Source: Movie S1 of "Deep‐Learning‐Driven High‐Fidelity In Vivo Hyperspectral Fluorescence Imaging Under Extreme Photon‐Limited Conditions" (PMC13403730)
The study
The authors combine a line-scanning hyperspectral fluorescence microscope with a denoising network (DsRAN-NMF) to separate strongly overlapping fluorescent signals in dim images of zebrafish, and use it to study nanoplastics taken up by the fish.

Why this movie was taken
It is the fast, local 2D time series of nanoplastics in vessels. Transgenic kdrl:EGFP zebrafish (EGFP in endothelial cells and vessels), 12 days post-fertilisation, were exposed to 5 mg/L YFP-labelled 0.2 µm plastic beads for 48 h, then anaesthetised and embedded in agarose. Images are network-enhanced. Single panel; cyan is most likely vessels and yellow nanoplastics, following a similar colour key in the paper; the orange-red at the top edge is not explained. Acquired at 0.5 s per frame; printed clock 0.0 to 15.0 s. The file repeats frames (about 31 distinct of 121). No scale bar is visible.

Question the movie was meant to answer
How do labelled nanoplastics behave in the vessels of a live fish over seconds, and where are they?

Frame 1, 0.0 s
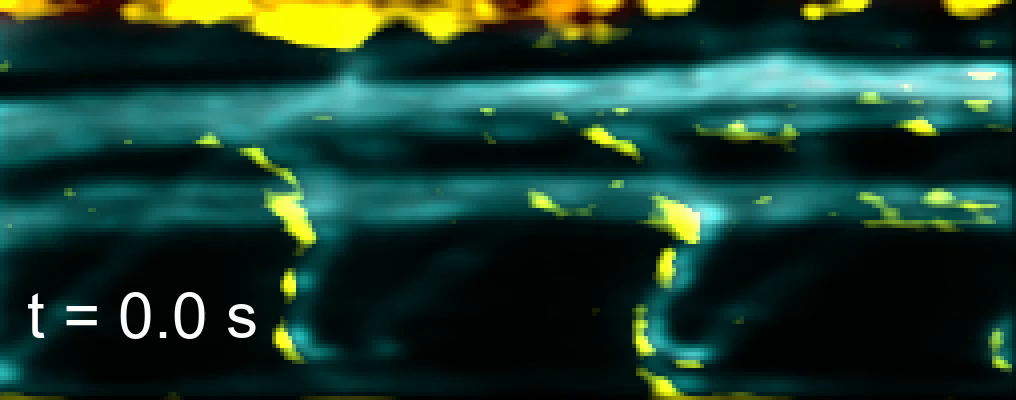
This is the trunk of a 12-day zebrafish larva, where the heart drives blood tailward through the dorsal aorta, through segmental vessels between the muscle blocks, and back through the cardinal vein. kdrl:EGFP marks the endothelium, outlining two parallel axial vessels with thin segmental branches on the side away from the gut. Because those branches normally run dorsally, the axial vessel at their base is probably the aorta, the broader one nearer the gut the vein, and the fish lies belly-up in this view. Fainter endothelial limbs continue obliquely from both branches across to the vein, so the branches may be segmental veins crossing the aorta rather than its arteries. The strong nanoplastic-channel signal beyond the vein would fit beads in the gut, although autofluorescence is possible.

After 48 h of exposure, nanoplastic signal is already at the vessels, unevenly distributed: dense patches sit where the branches meet the axial vessel, broken lengths follow the branches, and oblique strands and smaller patches lie along and between the axial vessels. Single 0.2 µm beads are too small to show their shape here, so the larger patches probably represent aggregates or bead-loaded cells. Several run beside the endothelial signal rather than within it, so wall-associated, perivascular, macrophage or lymphatic locations remain open, as does imperfect separation of YFP from EGFP or pigment-cell fluorescence. In another study of younger larvae bathed in polystyrene beads, 50 nm but not 100 nm beads were seen in vessels (PMC9505408), so bead identity matters.

One frame cannot show motion. The series tests which signal travels with blood, jumping between half-second samples, and which stays lodged.

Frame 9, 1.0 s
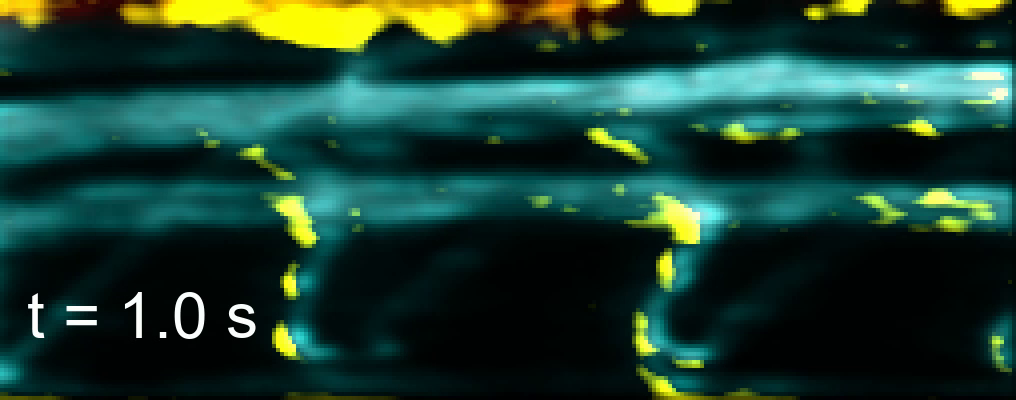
The nanoplastic signal separates into a retained fraction and an unsettled one. The dense patches at the two segmental-vessel junctions, the beads strung along those branches and the oblique strands between the axial vessels all hold position for a full second. In other studies of 6-day larvae, aortic blood cells peak at about 300–500 µm/s (PMC9251365), so this material is not moving freely with normal flow. It is probably stuck to the wall, taken up by cells or lying outside the lumen.

Within the presumed aorta, the patch between the two branches loses its tail and fades by 1.0 s. The endothelial EGFP around it is about a tenth dimmer at the same moment, in a band that crosses both axial vessels together. Uneven scanning or excitation therefore probably pushes this weak deposit below detection, and bead loss need not be invoked. The cluster farther along rearranges while isolated specks come and go, and none can be followed from one sample to the next, so no flow direction emerges. The thin extension beside the second junction patch is equally ambiguous. The endothelial outline keeps its position, which argues against whole-fish movement.

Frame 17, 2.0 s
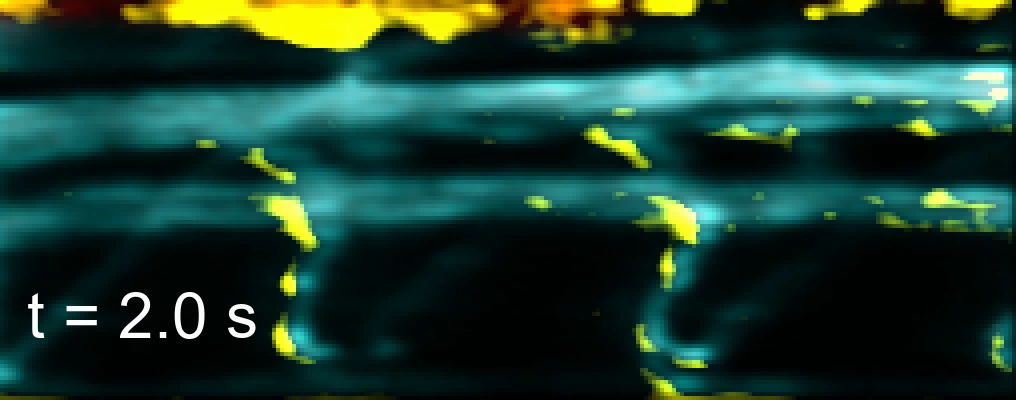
The retained nanoplastic fraction is still in place after two seconds, and its visible extent follows how brightly the surrounding endothelium is imaged. Along the second segmental vessel, signal extends into the gaps between bead patches at 1.5 s. By 2.0 s the patch at the bend is much shorter, while the EGFP beside it has dimmed by about 15%. The near lobe of the far aortic cluster also breaks into specks as its endothelium dims by about a tenth. Both losses are too fast for a cell to crawl or take up beads, and they fit a passing band of weaker imaging better than bead release. A few beads passing the lodged material cannot be excluded.

At the first segmental level the junction patch thins at 1.5 s as its surroundings dim, then is full again at 2.0 s once they recover. The aortic patch between the branches remains at its site in compact form. No matching patch appears elsewhere when a deposit shrinks, so transport remains unproven.

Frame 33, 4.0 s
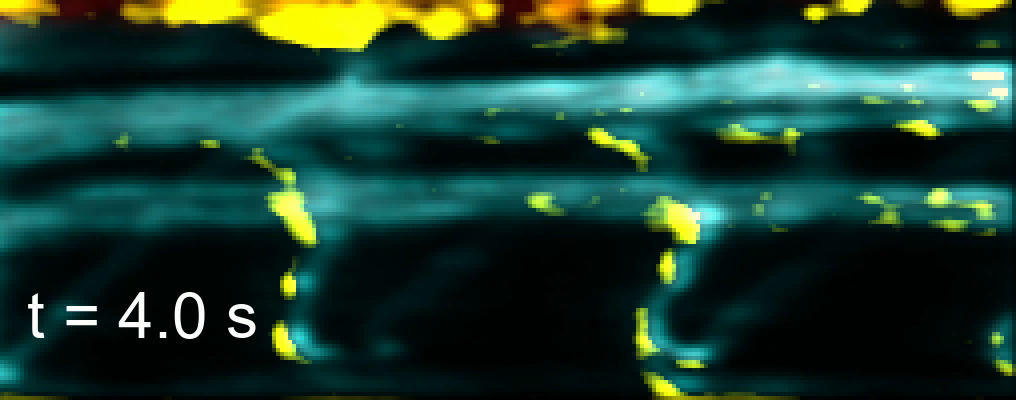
The nanoplastic signal now looks more fully retained, because material that seemed to leave returns to the same place. In the far aortic cluster, the lobe nearest the second segmental branch reappears at 2.5 s, shrinks at 3.0 s and is back at 3.5 and 4.0 s. This weakens the suggestion that its beads had departed. The signal at the second branch's bend has also lengthened again and stays so.

At the first branch, the junction patch, the oblique strand and the nearby speck all weaken at 3.0 s and recover by 3.5 s without relocating. The strand loses most of its signal while endothelium around it dims by about a tenth. The second junction patch, outside the dim band, keeps its full signal. The vessel outlines do not shift, so local dimming of the image explains this better than a heartbeat movement, a frame-wide change or bead exchange. By 4.0 s the strand's inner end touches the junction patch, as it did at 0.0 s, so dim material may join them. A faint speck on the aorta-facing edge of the vein, clearer from 2.5 s, also stays at its site. No bead can be tracked downstream.

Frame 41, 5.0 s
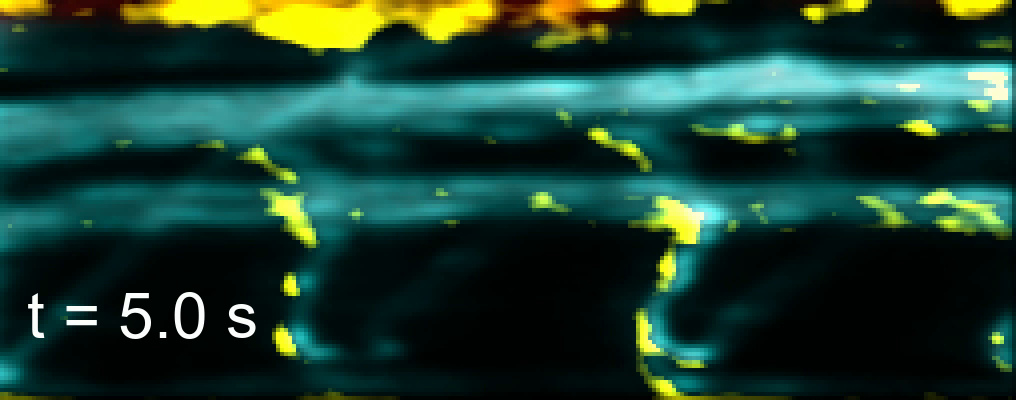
Blood-borne beads may be showing briefly in the presumed aorta, while the main nanoplastic deposits stay where they were. At 5.0 s several isolated specks lie in the aorta between the two segmental branches, where none were detected at the same sites at 4.0 or 4.5 s. Lone appearances are what fast-moving beads or small clumps would give at half-second sampling. However, two of these sites held specks earlier, one just beyond the first junction at 1.0 s and one midway along at 1.5 to 3.5 s. Specks are also almost absent from muscle, where there is little EGFP. Dim retained material or imperfect YFP–EGFP separation is therefore at least as likely as passing beads, and no flow direction can be read.

In the far aortic cluster, separate spots fill in as oblique streaks over the same stretch. The second junction patch gains a thin tail along the aortic wall, and the patch beside the vein extends toward that branch; both extensions persist from 4.5 to 5.0 s. Beads could be gathering beside lodged material, but dim parts of existing deposits rising above detection, as seen before, is more likely.

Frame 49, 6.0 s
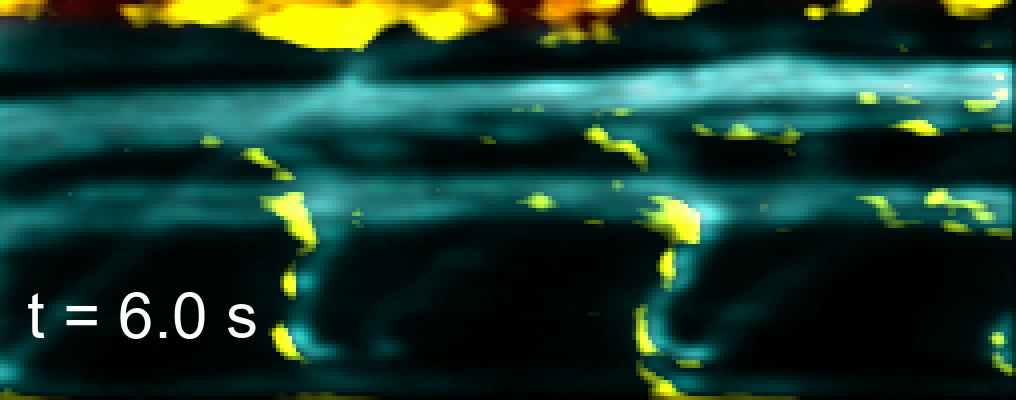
The nanoplastic deposits remain anchored while blood, if flowing normally, should have passed them many times over, and the case for visible bead transport weakens further. The specks that appeared in the presumed aorta at 5.0 s are gone by 5.5 s, but the one just beyond the first segmental junction returns at its old site by 6.0 s, as expected of dim retained material. Two new specks near the second junction remain ambiguous.

In the far aortic cluster, the oblique streaks break up at 5.5 s as the endothelium around its outer part dims by about a tenth, then partly rejoin over the same stretch, arguing against progressive bead accumulation. Along the second branch, signal briefly bridges a gap at 5.5 s, as it did at 1.5 s, then retreats by 6.0 s as local EGFP dims again.

In the presumed vein, pale overlap with bright endothelial signal shrinks at the far end, while a faint patch on its aorta-facing side strengthens in place. Because kdrl:EGFP is strongest there, imperfect YFP–EGFP separation could explain the overlap as readily as beads in the vein.

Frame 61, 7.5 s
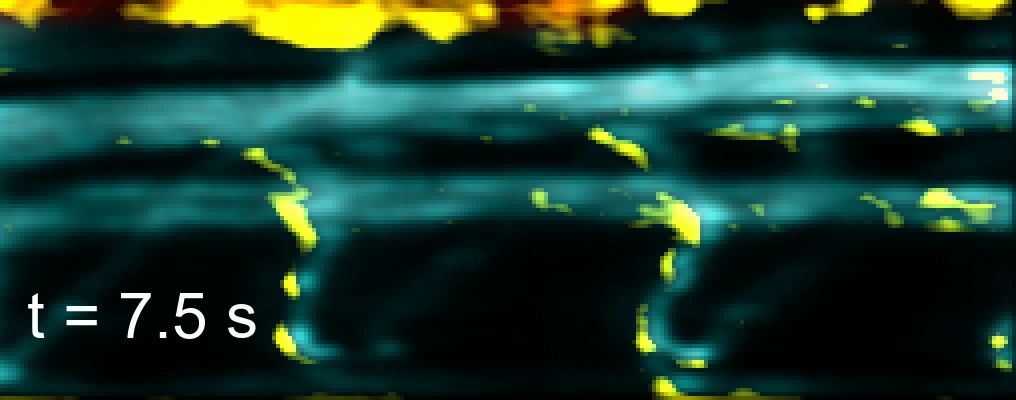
The nanoplastic deposits stay lodged, and their shifting edges now show a repeating cause that is not transport. At the second segmental junction, the patch spreads back along the aorta at 7.0 s, then retreats by 7.5 s to a narrow core with ragged prongs, as endothelial EGFP around it dims by about a tenth. The first junction patch thins at 7.0 s in the same way, as it did at 1.5 s. The far cluster's near lobe breaks up at 7.0 s and is little more than a thin streak at 7.5 s. The aortic patch between the branches changes outline from sample to sample without leaving.

These sites do not change in step: one spreads while another fragments. The dim bands cross both axial vessels and the branches together and return in the same pattern every 5.5 s. That is too widespread and regular for blood or local wall motion, and probably reflects scanning or excitation. Weak deposit margins then drop out wherever a band lies.

The pale overlap at the vein's far end shrinks and regrows. Spots along the vein's aorta-facing side merge into a line, and the first junction patch meets its oblique strand as brightness there recovers. Both probably reveal dim material already present.

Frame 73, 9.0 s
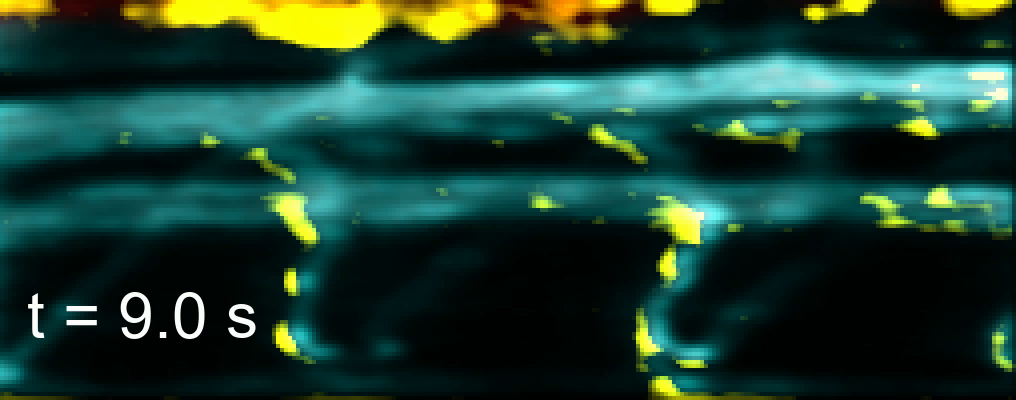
The nanoplastic deposits still hold their sites, and the one at the second segmental junction regains its earlier size as the dim band leaves it. Its ragged prongs fill in by 8.0 to 8.5 s, and its core broadens, with its edge overlapping the bright junction endothelium. At its fullest it is no larger than at 7.0 s, so this is recovery rather than beads caught from passing blood, and no arriving clump is seen.

The axial patch between the branches nearly vanishes at 8.5 s and is back at the same site by 9.0 s. In the far aortic cluster, the near lobe also shrinks at 8.5 s and strengthens by 9.0 s. Both losses coincide with endothelial EGFP about a tenth dimmer around them, so local redetection fits better than beads shifting along the aorta. The cluster's large patch breaks up over the same period without that match, so its cause stays open.

Pale overlap points appear within the vein's brightest kdrl:EGFP signal at 8.0 s; the one near the second branch remains at 8.5 s and is gone by 9.0 s, when EGFP there is weaker. Holding position and following EGFP brightness favour imperfect unmixing over flowing or briefly lodged beads.

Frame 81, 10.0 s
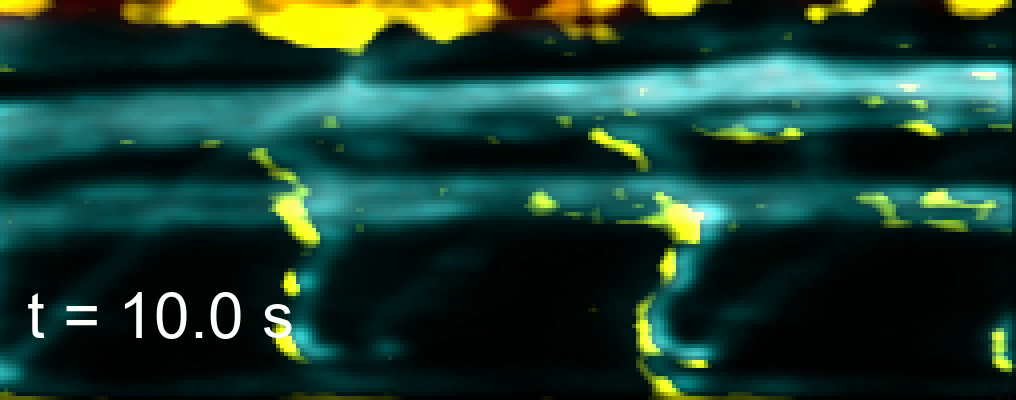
The nanoplastic deposits stay lodged, but at the first segmental branch they again look like parts of one continuous track. The oblique strand's near end meets the junction patch at 9.5 s while its middle drops out, and by 10.0 s the whole strand is filled and joined, as it briefly was at 0.0, 4.0 and 7.5 s. With no clump seen travelling along it, this probably reveals dim material already present. The second branch has the same strand, junction patch and beaded string. At both levels the strand runs beside the endothelial limb that links the branch to the vein. The nanoplastic signal therefore follows a vessel from the vein, across the aorta and out between the muscle blocks, which is the course of a segmental vein. A perivascular or lymphatic track beside that vessel remains possible.

At the second junction, a thin tail and specks extend along the aorta toward the enlarged patch between the branches. Bead capture is possible, but similar extensions have retreated before. The far cluster's near lobe thins again, so its strengthening at 9.0 s was not lasting gain. A pale point returns in the vein near the second branch, consistent with recurrent unmixing error.

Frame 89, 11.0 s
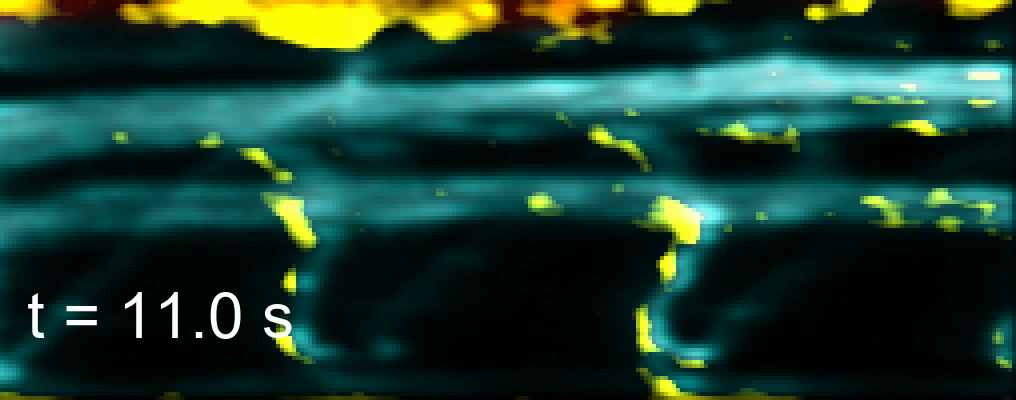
The nanoplastic deposits stay anchored, but the apparent continuity at the first segmental branch does not last. The oblique strand separates from the junction patch at 10.5 s, when the endothelium around that patch is imaged about 7% dimmer, and is still separate at 11.0 s, although its outer part strengthens. Because the joint is lost under dimmer imaging, separation does not show that the two are distinct deposits, and one continuous track remains equally plausible.

Just beyond that junction, a small cluster flares within the axial vessel at 10.5 s, then nearly vanishes. Specks have occupied this site several times since 1.0 s, so dim retained material crossing the detection limit fits better than a passing clump. The tail at the second junction also retreats, arguing against lasting bead capture there.

At the field's edge near the next segmental level, a deposit hollows and fades by 11.0 s. Beads may have left, but none is seen departing. The local imaging is not dimmer then, and endothelial signal there does not rise overall to match the loss, so neither the dim bands nor reassignment of YFP to EGFP clearly explains it. A small wall movement or unstable detection remains possible.

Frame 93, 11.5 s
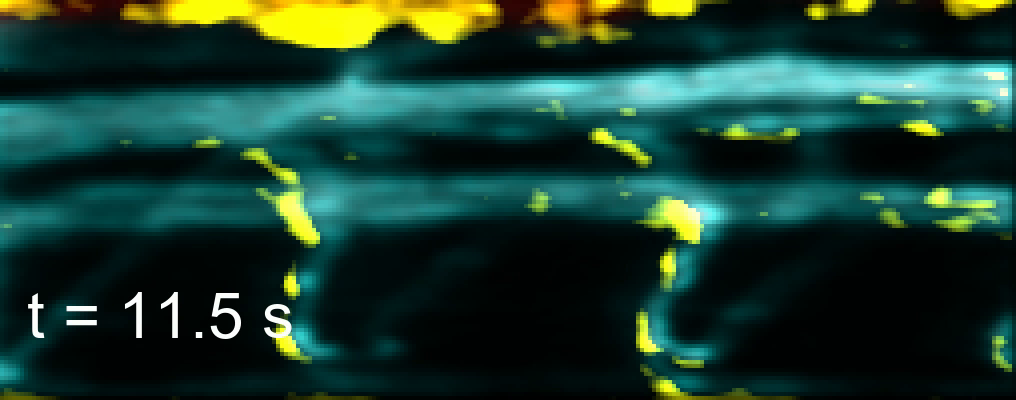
The nanoplastic deposits stay anchored, and two apparent changes at 11.0 s prove short-lived. At the field's edge near the next segmental level, signal refills into a curved rim beside the endothelium, so the earlier fading was probably not beads leaving. At the first segmental branch, the oblique strand fills its middle gap and again meets the junction patch, as the local image brightens. Contact has now recurred several times under the better imaging, which supports one dim, continuous deposit, though two touching ones remain possible.

In the axial vessel, the patch between the branches becomes fainter without relocating. In the far cluster, the near lobe splits and dims while its neighbour brightens and joins its streaks. Neither change matches a dim band. The pairing could suggest beads shifting along the vessel, but no clump is seen crossing the gap, and the two lobes show no consistent exchange over the preceding samples. Unstable detection of retained material fits better; any freely flowing single beads would probably go undetected at this sampling.

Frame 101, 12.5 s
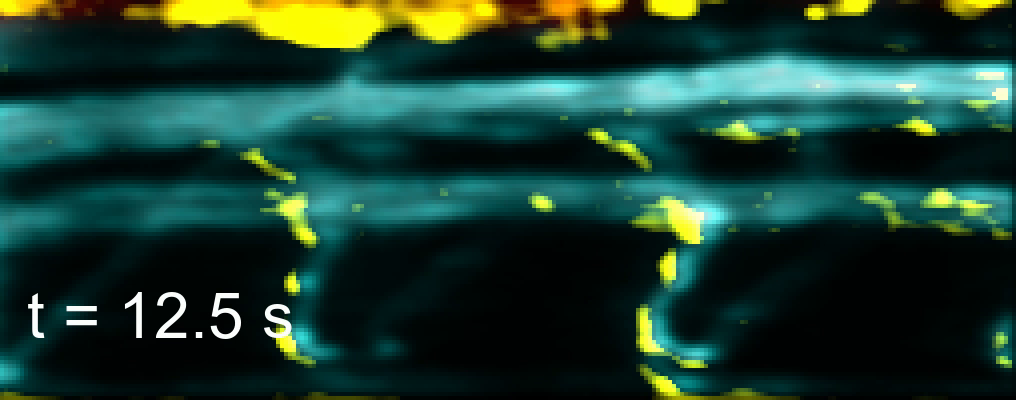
The nanoplastic deposits remain anchored, and the first segmental branch again shows loss and return in place. The inner half of its oblique strand disappears at 12.0 s, then reappears, thinner, along the same path by 12.5 s. The junction patch thins in its middle at 12.5 s. In both cases the surrounding endothelium is imaged 8 to 9% dimmer at that moment, and the patch thinned in the same way at 1.5 and 7.0 s, two earlier passes of the 5.5 s pattern. This is retained material slipping out of detection, and a clump carried off by blood would not be replaced so exactly.

The axial-vessel patch between the branches dims further at 12.0 s under the same kind of band, then becomes compact and bright again. The far cluster's near lobe rejoins into a streak.

Beads along both branches stay beside the endothelial signal, on the same side and at a similar distance. In other zebrafish studies, lymphatics run mainly along arterial segmental vessels (PMC9042226), which fits less well if these branches are veins; macrophages beside the vessels could also hold beads. The same sideways offset appears at the junctions and strands, so a spectral or registration offset is a serious alternative.

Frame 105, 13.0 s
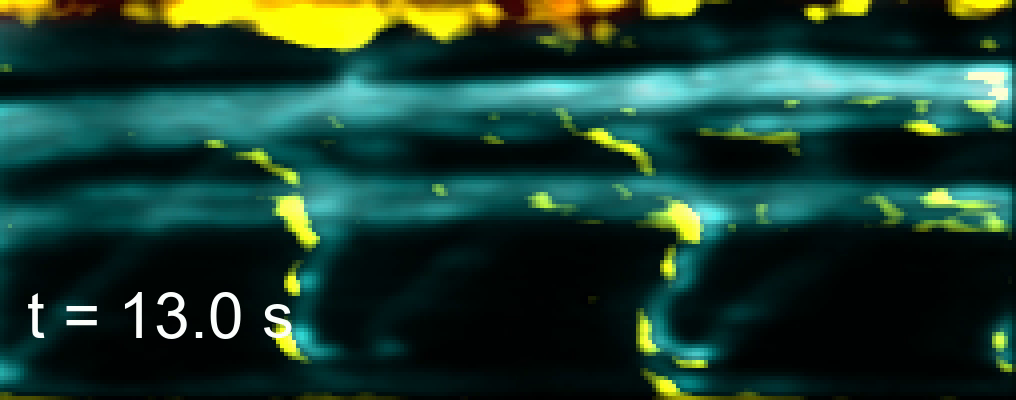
The nanoplastic deposits stay anchored, while the strands between the axial vessels reveal more of their course toward the presumed vein. At the second segmental level, a thin extension appears at the strand's vein-facing end. At the first, the strand's middle fills in again and its outer end points to a speck on the vein's edge. Local imaging is at or above its usual brightness at both strands, and no clump is seen moving along either path, so this is probably dim retained material becoming detectable. It modestly supports tracks linking the segmental levels to the vein, as segmental veins or spaces beside them would do, but neither strand joins its junction patch in this sample.

Elsewhere the imaging dims. The second junction patch shrinks to one of its smallest extents, the bead patch beyond it narrows, and the thick patch on the vein's aorta-facing side flattens into a thin line at the same site. Endothelial EGFP around them is 6 to 11% weaker, so a dim band explains these changes better than bead release or remodelling, for which half a second is too short. Pale overlap expands at the vein's bright far end, where YFP–EGFP separation remains doubtful, so it is weak evidence for bead arrival.

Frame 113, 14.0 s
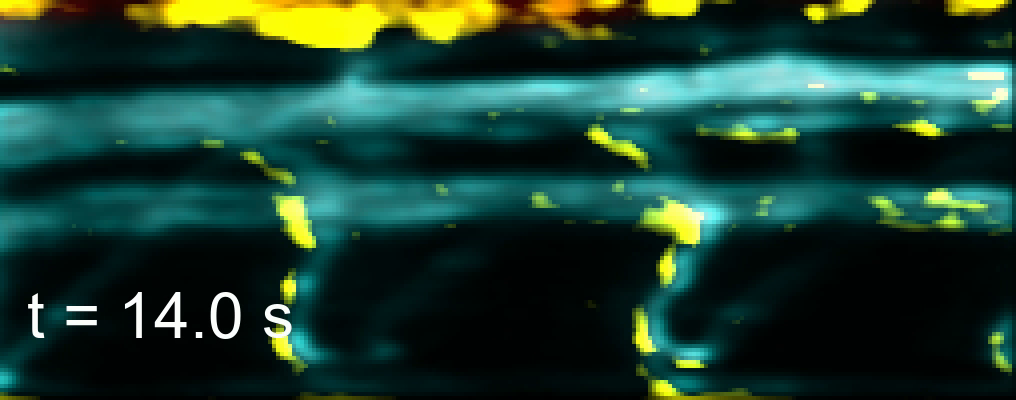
The nanoplastic deposits remain lodged, but the extended track at the second segmental level is not sustained. The thin vein-facing extension is gone by 13.5 s, leaving only a faint speck near its course at 14.0 s, so it remains a single, weak hint of a link to the vein. At the first level, the strand meets its junction patch at 13.5 s and separates again as the endothelium around the strand dims. This repeated contact keeps a dim, continuous deposit possible, without showing beads moving along it.

The second junction patch broadens along the axial vessel through 14.0 s, overlapping bright endothelium. Its signal rises steadily as endothelial EGFP around it recovers from about 7% below its usual level to slightly above it, and it ends no fuller than at 10.5 s. With no clump seen arriving, recovery from a dim band is likelier than capture. The patch between the branches fades at 14.0 s in the opposite way, under a new band. The flattened line beside the vein also thickens again in place, arguing against lasting remodelling. Pale points in the vein change position where kdrl:EGFP is strongest; passing beads are possible, but unstable YFP–EGFP separation is likelier.

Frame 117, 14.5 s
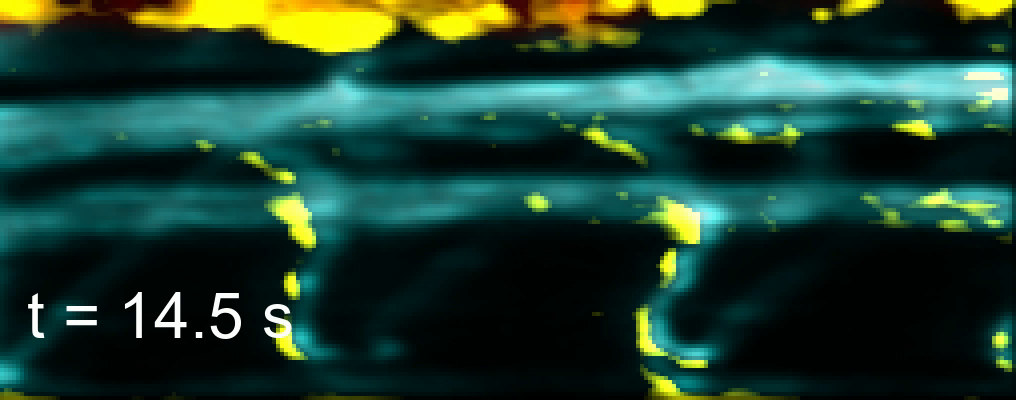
The trunk moves at 14.5 s, and nanoplastic deposits move with the tissue. The presumed vein slides along the body axis by roughly a sixth of its own width, while the gut-side signal shifts the opposite way by a similar amount. This is the clearest tissue displacement in the series so far, probably a gut contraction or a twitch of the anaesthetised fish. The oblique strand at the second segmental level and the patch beside the vein's far stretch follow the vein by about half as much, the axial patch between the branches follows slightly, and the second junction patch and branch beads hardly move. That gradient is what material attached to tissue would show, rather than beads carried by blood.

The second junction patch loses its broad side along the axial vessel, returning to a narrower core with thin prongs, so its fullness at 14.0 s did not last. No departing clump is seen. The oblique strand at that level thins as endothelium around it is imaged about a tenth dimmer, but faint specks line up beyond its vein-facing end, a second hint of a dim track toward the vein. Where the branch bends, separate deposits join around the outside of the curve, as wall-associated or perivascular material would, though a fixed channel offset could contribute.

